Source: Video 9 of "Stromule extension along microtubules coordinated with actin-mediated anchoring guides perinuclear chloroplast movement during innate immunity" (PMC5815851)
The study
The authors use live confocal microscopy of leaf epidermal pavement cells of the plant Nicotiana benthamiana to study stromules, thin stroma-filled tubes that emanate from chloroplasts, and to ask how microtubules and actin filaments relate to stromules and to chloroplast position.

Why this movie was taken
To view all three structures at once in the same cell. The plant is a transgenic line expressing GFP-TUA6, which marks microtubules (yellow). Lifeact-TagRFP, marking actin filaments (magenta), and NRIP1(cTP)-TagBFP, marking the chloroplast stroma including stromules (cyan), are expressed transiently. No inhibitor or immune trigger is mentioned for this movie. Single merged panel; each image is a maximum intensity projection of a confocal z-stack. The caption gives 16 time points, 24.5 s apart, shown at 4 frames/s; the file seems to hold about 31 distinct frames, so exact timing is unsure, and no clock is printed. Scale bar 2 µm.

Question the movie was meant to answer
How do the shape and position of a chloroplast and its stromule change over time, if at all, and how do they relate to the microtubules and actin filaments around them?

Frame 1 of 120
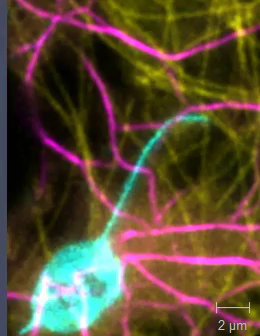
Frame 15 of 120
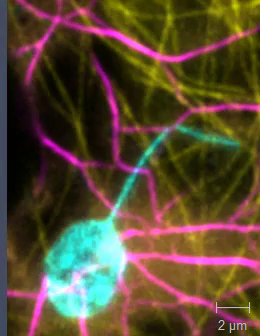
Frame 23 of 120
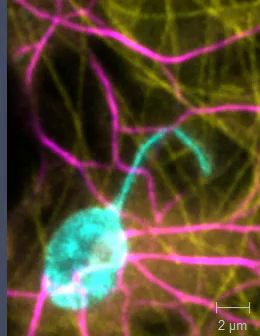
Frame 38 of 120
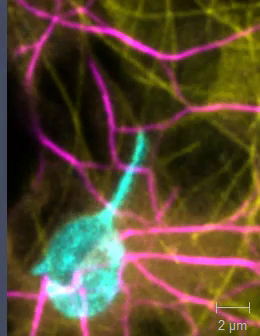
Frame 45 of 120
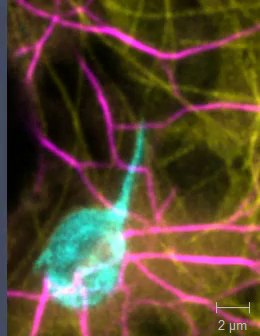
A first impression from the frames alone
One actin crossing acts as a lasting pivot and lies where the chloroplast body ends up. The frames show the stromule crossing this filament within roughly half a micrometre of the same point from the start. The point survives the tip swing (frames 17-23), loss of the distal bend (33-38), the shift of the stromule base (39-45), microtubule-aligned regrowth (55-62) and collapse (62-68). Retraction then stops there, and the body's front reaches it by frame 98. The notes treat the distal bend as the main hold and mention this crossing mainly later. Inference: this may be the primary, longer-lived anchor and the distal bend a secondary one. A fixed crossing can also arise by geometry, because a tube between a slowly moving base and a distant tip need not slide far sideways, and a projection cannot prove contact.

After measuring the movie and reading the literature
Stromule crosses one actin filament at steady spot
In one movie of one chloroplast, a thin tube keeps crossing an actin filament at nearly the same spot and pauses just beyond it when it shortens, but nothing measured shows that the filament holds the tube there, and the chloroplast later moves past it.

Two tests that would settle this cannot be run: contact between tube and filament needs the unprojected stacks, and load needs the filament to be cut. What follows concerns one stromule in one movie.

A chloroplast in a leaf epidermal cell sends out a stromule that crosses a fine actin filament near the filament's corner. The first reader saw the crossing stay put while the tip swung, shortened, regrew and collapsed, and suggested that it was the main, lasting anchor.

The steadiness is real. The file has 16 distinct images, and in 12 of them the crossing stays within 0.46 µm, SD 0.14 µm. At the final collapse the tip rests 0.3-0.7 µm beyond the filament for three images.

Steadiness alone does not make a pivot. Nothing singles out the filament: sideways motion is broadly flat along the lower shaft and grows towards the tip. The quietest point falls near the crossing in 14% of resamples and in none of nine leave-one-out runs, although the difference from points baseward is within error. The tube is straight there in 9 of 9 images. The same method does find the true distal hold. Against my reading, the first five images give a shallow minimum that includes the crossing, and a long-chord geometric prediction fits poorly (r = 0.33). A weak pivot therefore remains possible.

The pause is one event, and over half the shaft lay within 0.5 µm of some actin, so stopping near a filament is not surprising. A microtubule also lies just beyond the tip in all three pause images, so actin and microtubule holds cannot be separated.

The ending needs rewording. The body does not stop at the crossing: its front is level with it at frame 93 and 1.1 µm past it by frame 116.

The source paper already describes actin anchor points along stromules, including retraction to a mid-length crossing (Fig 6B-C, Fig 6 supplement 1), which I saw in 1 stromule of Video 7. A lasting crossing, apparently bent, is seen in 1 stromule of Video 6. For this movie the drawing marks only the upper branch, and the other Fig 8 supplements do not bear on it.

My conclusion, inferred: steadiness mostly by geometry, perhaps with a brief late hold (about 60%). It is an unmarked, weaker example of a reported behaviour.

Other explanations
1. Lasting primary actin pivot (first reader). For: steady in 12 of 16 images, outlives the distal bend, one pause nearby. Against: no minimum tied to the filament, no kink in 9 of 9, no shift of the filament towards the body during collapse (registered row at x=137: 169.9, 169.2, 169.5), body passes it. About 15%.
2. Late tip held by a microtubule. For: in 3 of 3 pause images a microtubule ridge lies just beyond the tip, within about 0.1-0.4 µm sideways at 8 px ahead; Fig 8B draws the final nub on that microtubule. Against: actin edge is 0.54, 0.35 and 0.13 µm from the tip, so the two cannot be separated. This explains the pause, not the earlier steadiness. About 20%.
3. Unlabelled ER or cytoplasmic channel fixing the path. Plausible from Fig 2 and PMC10726010, not testable here. About 5%.
4. Artefact. Drift up to about 8 px was corrected and repeats removed; projection limits any claim of contact, not the position.

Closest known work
PMC5815851 (source, opened by passages and figures): same actin anchor points and retraction to a mid-stromule crossing (Fig 6B-C, supp 1B). Its anchors are mostly kinked or curved; this crossing is straight and unmarked. Left as new: only the description of this one unmarked crossing and the body passing it.
PMC10726010 (opened by passages): stromule points linked to ER by membrane contacts, retracting when the link breaks; no actin pivot in the passages read.
PMC11094753 (abstract in search only, not opened): very thin cytoplasm, so projected crossings may be physically close; this favours contact being possible.
Gunning 2005 and Erickson et al. were seen only as citations, not opened.

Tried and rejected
Thinning at the crossing: green area ratio to flanks 0.91 ± 0.15, no lower than 0.82-0.83 at 3-9 px tipward, so not specific. Quietest point lies baseward of the filament: dropped as a claim, since the bootstrap interval includes zero. Filament pulled towards the body: not seen. Long-chord prediction: r = 0.33, not decisive and partly against the geometric reading. Pause near actin as proof of anchoring: rejected, actin lies within 0.5-0.7 µm of 52-68% of the shaft. A far-right reference filament was unusable because the tracker jumped filaments.

